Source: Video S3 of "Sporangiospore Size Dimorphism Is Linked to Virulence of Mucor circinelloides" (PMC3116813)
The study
The authors compare asexual spores (sporangiospores) of different sizes from M. circinelloides isolates, looking at their structure, growth and behaviour in host animals and with host cells.

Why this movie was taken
It is one of three matching movies in which cultured J774 murine macrophages are given large spores, small spores, or small spores enlarged beforehand in rich medium. This one uses the large spores, from a (−) mating type isolate of M. c. f. lusitanicus (probably R7B, mean spore length about 12 µm; the strain is not named for this movie). Macrophages were layered in a 6-well plate at 10^5 cells/ml, the same number of spores was added, and imaging began immediately. Single panel, greyscale transmitted light, no fluorescent marker. Images were taken every 30 s and assembled into a movie; whether every image was kept is not stated. No clock or scale bar is visible in the frames supplied.

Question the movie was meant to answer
What happens to the large spores and to the macrophages over time when they are kept together?

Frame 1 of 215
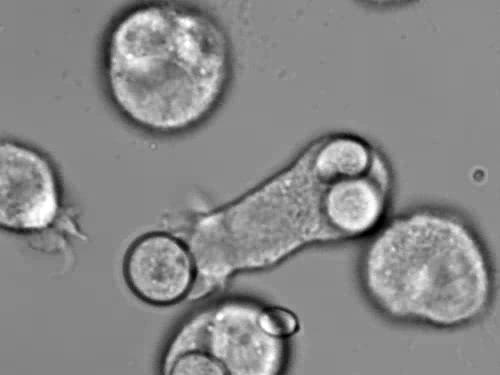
This is a contest between J774 macrophages and *Mucor* spores. A macrophage normally binds a fungal wall through surface receptors, pushes actin-driven membrane around the particle and seals it in a phagosome, which then acidifies and fuses with lysosomes. The spore, in warm nutrient medium, can leave dormancy: it takes up water, swells evenly in all directions, then fixes a growth axis and pushes out a germ tube. The experiment asks which programme prevails when the spore is large: does the phagosome hold it, or does it germinate and outgrow its host?

Engagement is already under way. The central macrophage is stretched and polarised, with two smooth, refractile bodies, probably spores, packed into one end and apparently enclosed by its outline. At its opposite end, thin ruffles meet a third spore that still has a sharp, free outer edge, so this one is bound but not engulfed. The macrophage below carries a very large round body, part of a second at the edge of the field, and a small ellipsoid one at its margin; the small one is probably a spore that has not swollen. The upper macrophage also holds a granular round inclusion, probably a spore. The left-hand macrophage extends ruffles, while the right-hand one is rounded without clear cargo. No germ tube is visible. A single plane cannot prove that the spores are internalised.

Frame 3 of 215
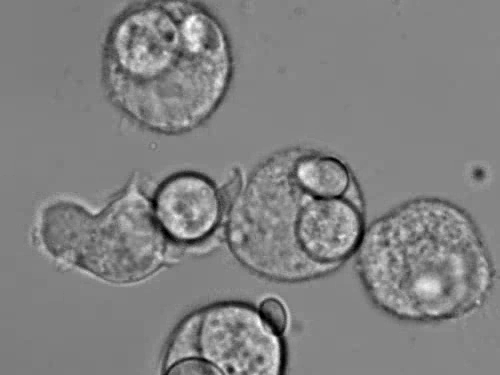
The macrophages are competing for the unengulfed spore, and it is changing hands. The left-hand macrophage has crawled over to it, first with a broad protrusion and now with its body pressed against the wall. The central macrophage has withdrawn its long extension and rounded up, probably by releasing adhesions and contracting its actomyosin cortex. The spore has shifted by about its own diameter, presumably pulled or pushed by its hosts. Thin membrane runs along its lower side and cups the side facing the central cell. This could be the left-hand cell's phagocytic cup or leftover ruffle from the first cell, and engulfment is not complete.

The two spores in the central macrophage stayed within its outline throughout this reshaping, which strengthens the case for internalisation. The small spore below turned but stayed at its host's margin, as if tethered. The upper macrophage's inclusions remain in place, and a small bright inclusion, possibly a spore, now shows inside the right-hand macrophage. No spore has germinated, and two frames are too few to judge swelling.

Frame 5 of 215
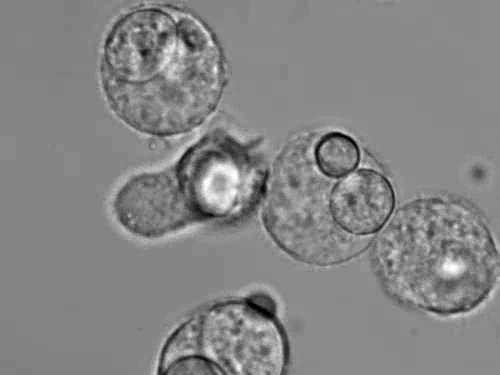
The left-hand macrophage is wrapping its front end around the contested spore. The spore first rolled round to the edge of this cell, its wall still mostly free, so the membrane cupping it earlier was not a sealed phagosome. Over the same interval the macrophage's smooth rear advanced by about a spore's width while ruffles gathered around the spore, as expected if actin-driven protrusion at the front is coupled to contraction behind. The spore now lies out of focus, so it may be mounted on the cell or partly engulfed; closure cannot be judged.

In the central macrophage, the smaller spore changed from oval to round at about its former short width. It probably turned end-on, which suggests a loose compartment. Neither spore there shows clear swelling.

The body on the lower macrophage now looks like a flattened dome, as a rigid spore would if it tipped partly behind its host; from this view alone a membrane bleb is also possible. No germ tube is visible.

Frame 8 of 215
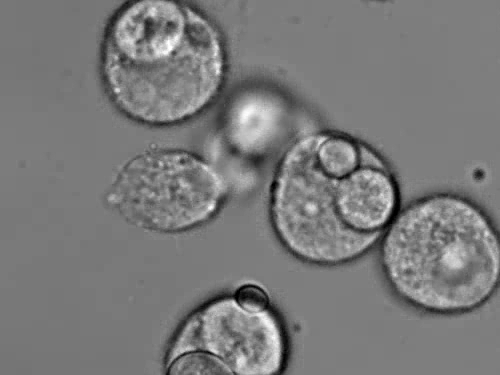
The left-hand macrophage is losing its hold on the contested spore. Its body has relaxed from a compact rear into a spindle tapering toward the spore. A bright, defocused body, most likely the spore, has moved off its front into the gap between the left, upper and central macrophages. Hazy material still lies between cell and spore, so thin membrane may tether them out of the focal plane. A spore bound at a few receptor sites could be pulled free by competing protrusions or by its holder's own contraction; a sealed phagosome should have travelled with the cell.

The small body on the lower macrophage again shows a complete, sharp-walled oval lying across the cell margin, which favours a rigid spore over a bleb. It is still attached but not clearly engulfed.

The central macrophage keeps both inclusions in place, with no convincing swelling and no germ tube.

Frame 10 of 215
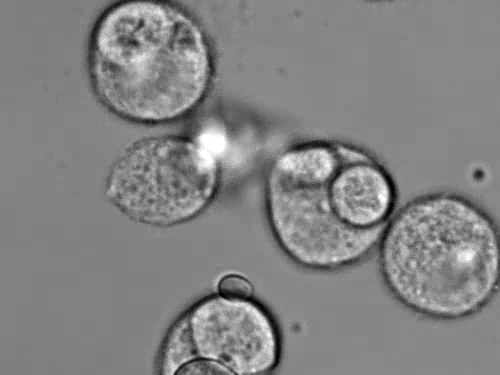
The left-hand macrophage is still reaching for the contested spore but does not clearly hold it. Its spindle-shaped front first swelled into a broad protrusion aimed at the bright, defocused body that is probably the spore, then shortened, leaving bright out-of-focus material over the cell margin. Its rear stayed drawn to a point. This fits actin-driven extension along a surviving tether followed by actomyosin contraction, though the bright material is irregular and could be lifted membrane lying with the spore. Contact is likely; closure cannot be judged.

In the central macrophage, the smaller spore has separated slightly from its larger neighbour and gone from round back to oval. That supports tumbling in a loose compartment, perhaps driven by the host cortex, rather than swelling.

The lower macrophage's small spore now projects farther beyond the cell edge, so it is surface-bound and not being engulfed. No germ tube is visible.

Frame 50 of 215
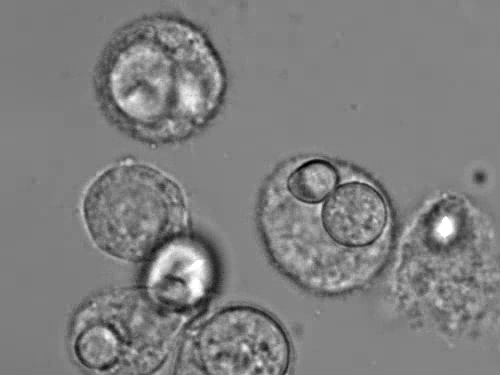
The right-hand macrophage has died, while its neighbours still contest the large spore. The cell was smooth and round with a pale inclusion inside; one frame later it was a ragged, granular remnant around that refractile body, and it has not recovered. Collapse within one frame fits membrane rupture. The inclusion was aboard beforehand, but nothing shows that it caused the death.

The contested spore can be followed, with little doubt about identity, through most of this interval. It lay free between the left-hand and central macrophages; the left-hand cell spread a broad sheet to it, thinned this to a strand and lost it; the spore then moved down beside the lower macrophage and back. Its diameter is now about a tenth larger than at the start, so it has probably begun to swell while free. A newly arrived macrophage, already carrying a round spore-like inclusion, has stretched out to it and shortened, and the spore has moved away from the central cell. Thin membrane from the left-hand macrophage touches it too, so neither cell has clearly captured it.

The small spore detached from the lower macrophage and travelled beside the large one, confirming a weak attachment. The central and upper macrophages each still hold two spores, without convincing swelling or germination.

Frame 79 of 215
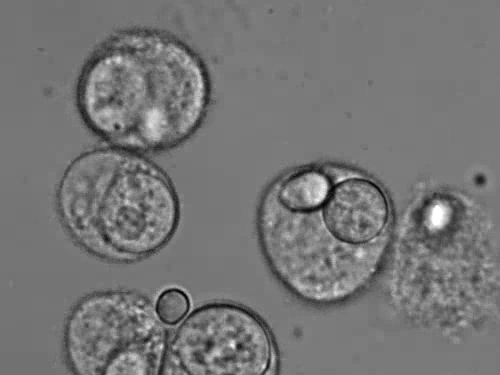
The left-hand macrophage has engulfed the contested large spore, and the uptake is visible. Within about five frames, thin membrane spread over the spore from this cell, the spore moved in from the margin, and it ended as a sharply walled sphere wrapped in a crescent of cytoplasm, with the host's outline widened to fit. This is what actin-driven membrane closing over cargo should look like, although one plane cannot show the final seal. The newly arrived macrophage that had also reached the spore was left without it and keeps only the inclusion it brought.

Swallowing is not followed by visible growth here. The engulfed spore has kept about the same diameter since uptake, the central macrophage's larger spore is unchanged while its partner has only tilted, and no germ tube is visible. The hosts are holding the spores, but nothing here shows killing; they could be restrained or simply still early in germination.

A small spore, probably the one that came off the lower macrophage, rests unengulfed between the two lower macrophages. The ragged right-hand cell stays flat and granular around a sharply walled, oval body, very probably a spore.

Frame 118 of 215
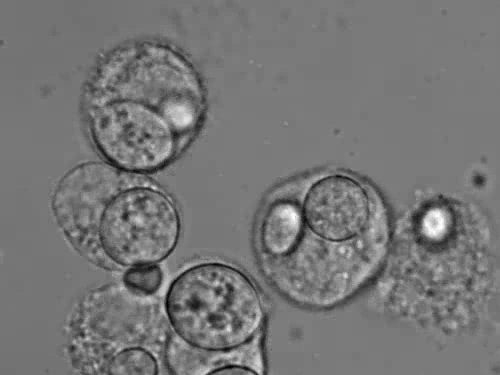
The living macrophages are still holding their spores rather than being outgrown. The lower right macrophage keeps thin, active membrane over its very large spore: small ruffles or blebs worked along the spore's outer edge, then settled into a close-fitting film, as expected if actin and cortical tension keep remodelling a stretched host. Its second round body is in view again at the edge of the field.

That large spore's internal dark patches rearranged without its outline clearly growing, probably droplets or vacuoles moving in living cytoplasm, though focus changes their contrast too. In the central macrophage, the spore pair swung round together while the larger spore kept its diameter, so host cytoplasm probably moved them. The engulfed spore in the left-hand macrophage also stays near its earlier size. No germ tube is visible; restraint and slow germination remain possible.

The spore in the dead right-hand cell behaves differently: it has widened by about a tenth and is changing from oval to round, the usual first step of swelling in *Mucor* (PMC10849972). It is therefore probably alive and leaving dormancy. The small free spore is now wedged between the left-hand and lower left macrophages; its flattened outline is probably overlap.

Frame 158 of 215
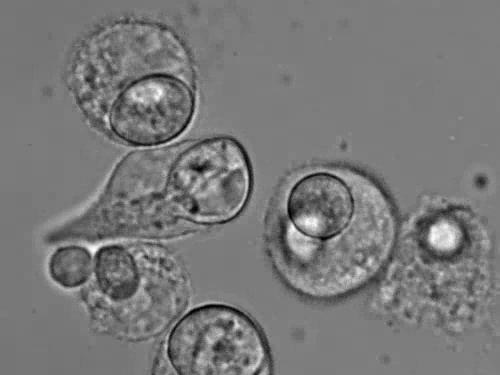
The large spore in the left-hand macrophage is becoming active, and polarised growth has probably begun. Its fine dark patches have given way to broad, pale, shifting compartments, probably vacuoles in living cytoplasm, and its diameter has grown by about 5% since the last note. From the side of the host away from the spore, a small bulge appeared and sharpened within about ten frames into a tapering process with a dark, out-of-focus tip. This is probably a young germ tube pushing host membrane ahead of it, though a host protrusion is still possible.

The lower left macrophage took up nothing new. The oval body it carries was pushed out to its margin, with membrane folded over it, and then carried back into its granular cytoplasm. Such tumbling suggests a mobile phagosome moved by the host's changing shape. The small unengulfed spore still sits outside against this cell and has become rounder and larger.

The spore in the dead right-hand cell has gone on swelling, while the central macrophage's larger spore has scarcely changed. The spores are therefore not in step, and those outside living cells are the ones visibly swelling.

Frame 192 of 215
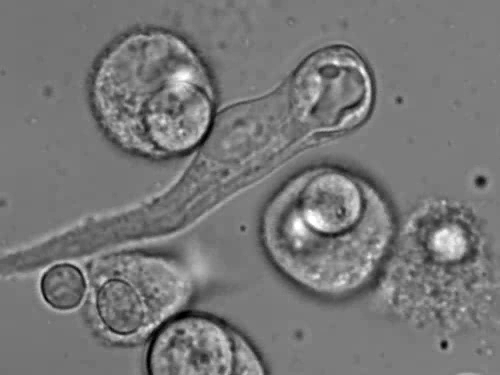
The large spore in the left-hand macrophage has almost certainly germinated, and its germ tube is stretching the host. A long, smooth-sided process of fairly even width now runs from the spore's neck. The distance from spore to tip grew steadily, from about two to more than four spore diameters in 30 frames, as the far end advanced in one direction and the spore was displaced the opposite way. This fits tip growth, with turgor pushing and vesicles delivering new wall at the apex. The spore's large pale compartment is probably a vacuole filling space as cytoplasm moves into the tube. An oval body resembling the host nucleus lies beside the tube, and thin membrane drapes over both, so the macrophage seems stretched but not visibly ruptured. Extreme host elongation remains a weaker alternative.

Other spores are active too, but not in living hosts. The small unengulfed spore and the spore in the dead right-hand cell continue to swell evenly, while the spores held by the central and upper macrophages show little or no growth. A living host may be holding back swelling, although these spores also differ in size and perhaps in age.

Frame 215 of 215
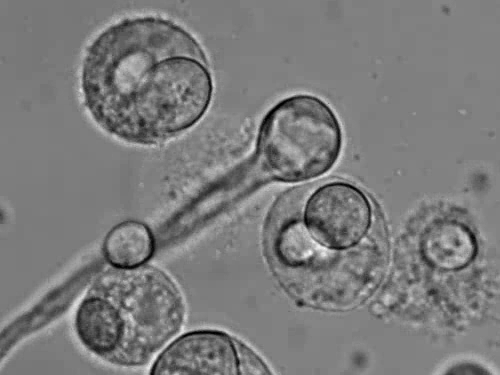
The germ tube has outgrown its host, and the left-hand macrophage has lysed. The host had gathered into a smooth, taut sheet over the spore and the base of the tube; it dimmed, and by the next frame only a flat, granular residue lay beside the fungus. That abruptness suggests membrane failure rather than crawling away. Tip growth probably strained membrane and cortex past their limit, though fungal products or a host death programme could have contributed. The fungus survives: its bare tube keeps a sharp wall, its compartments, probably vacuoles, still shift, and its tip has grown out of the field.

This rules out host elongation as the explanation for the long process, although the broad outline before lysis included draped macrophage as well as tube.

The residue resembles the ragged right-hand cell, strengthening the case that it too lysed; its spore has no germ tube but has kept swelling, to about 1.4 times its early diameter. The small unengulfed spore has also swollen, to about one and a half times its earlier diameter. The other macrophages still enclose ungerminated spores, with little or no growth in the central and upper cells. Uptake therefore delayed, at most, this spore's escape.

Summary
J774 macrophages capture spores with actin-driven membrane, and a spore can escape by germinating through its host. Times assume that every 30 s image was kept. If images were skipped, these are minimum times, and the cells' large displacements between frames suggest that they are.

In frames 1–50 (0–25 min), three macrophages contested one large spore without keeping it, while the central cell apparently held two others. The free spore's diameter grew by about a tenth. The right-hand macrophage collapsed between frames 37 and 38 (about 18 min) and never recovered. At frames 51–56 (25–28 min), the left-hand macrophage visibly engulfed the contested spore. The spore kept nearly the same size until about frame 118, then swelled slightly and formed pale compartments, probably vacuoles. A process that was probably the young germ tube appeared around frames 143–151 (71–75 min) and lengthened from about two to over four spore diameters between frames 158 and 188. At frames 209–210 (about 104 min) the host lysed, leaving residue beside an intact fungus. Meanwhile the small unengulfed spore and the spore in the dead right-hand cell swelled to about 1.5 and 1.4 times their earlier diameters, while spores in the central and upper macrophages hardly grew.

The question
The movie answers this partly. It shows that a large spore can germinate while held by a macrophage, extend a tube longer than its host and survive the host's lysis (frames 56, 158, 192 and 215). Macrophages can also hold spores for the whole movie without visibly killing them.

Only one spore clearly germinated. The others may be inhibited or merely slow; two were plainly swelling. Without a membrane or phagosome marker, internalisation is inferred from uptake and from spores moving with their hosts. Lysis followed tube growth closely, but cause is not proven. In other work, R7B spores inside J774A.1 cells had formed germ tubes by 5 h (PMC6428757), whereas elicited peritoneal macrophages almost stopped *M. circinelloides* swelling and germination (PMC10849972).

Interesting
1. Spores outside living cells swelled, while those in the central and upper living cells hardly did. This matches published restriction of swelling by macrophages (PMC10849972), but only two swelling spores are seen, and they were also the smallest. Small spores are expected to swell longest anyway. Test by tracking many size-matched spores inside, outside and in killed macrophages.

2. The spore that germinated was not the largest: the very large spore in the lower right macrophage showed no tube in view. The germinating one spent about 50 frames outside and had probably begun to swell before uptake. A head start might matter, but spore age or phagosome chemistry could too. Test by timing uptake against swelling, with nuclear and pH dyes.

3. Two macrophages lysed abruptly, one stretched by a tube and one early, around a small spore already inside it that had no tube. Membrane reserve may run out in the first; the second could be unhealthy, or killed by fungal products. Abrupt failure is well supported; mechanism is a guess. Test with propidium iodide, membrane-tension and galectin-3 reporters, gasdermin-deficient macrophages, killed spores and spore-free controls.

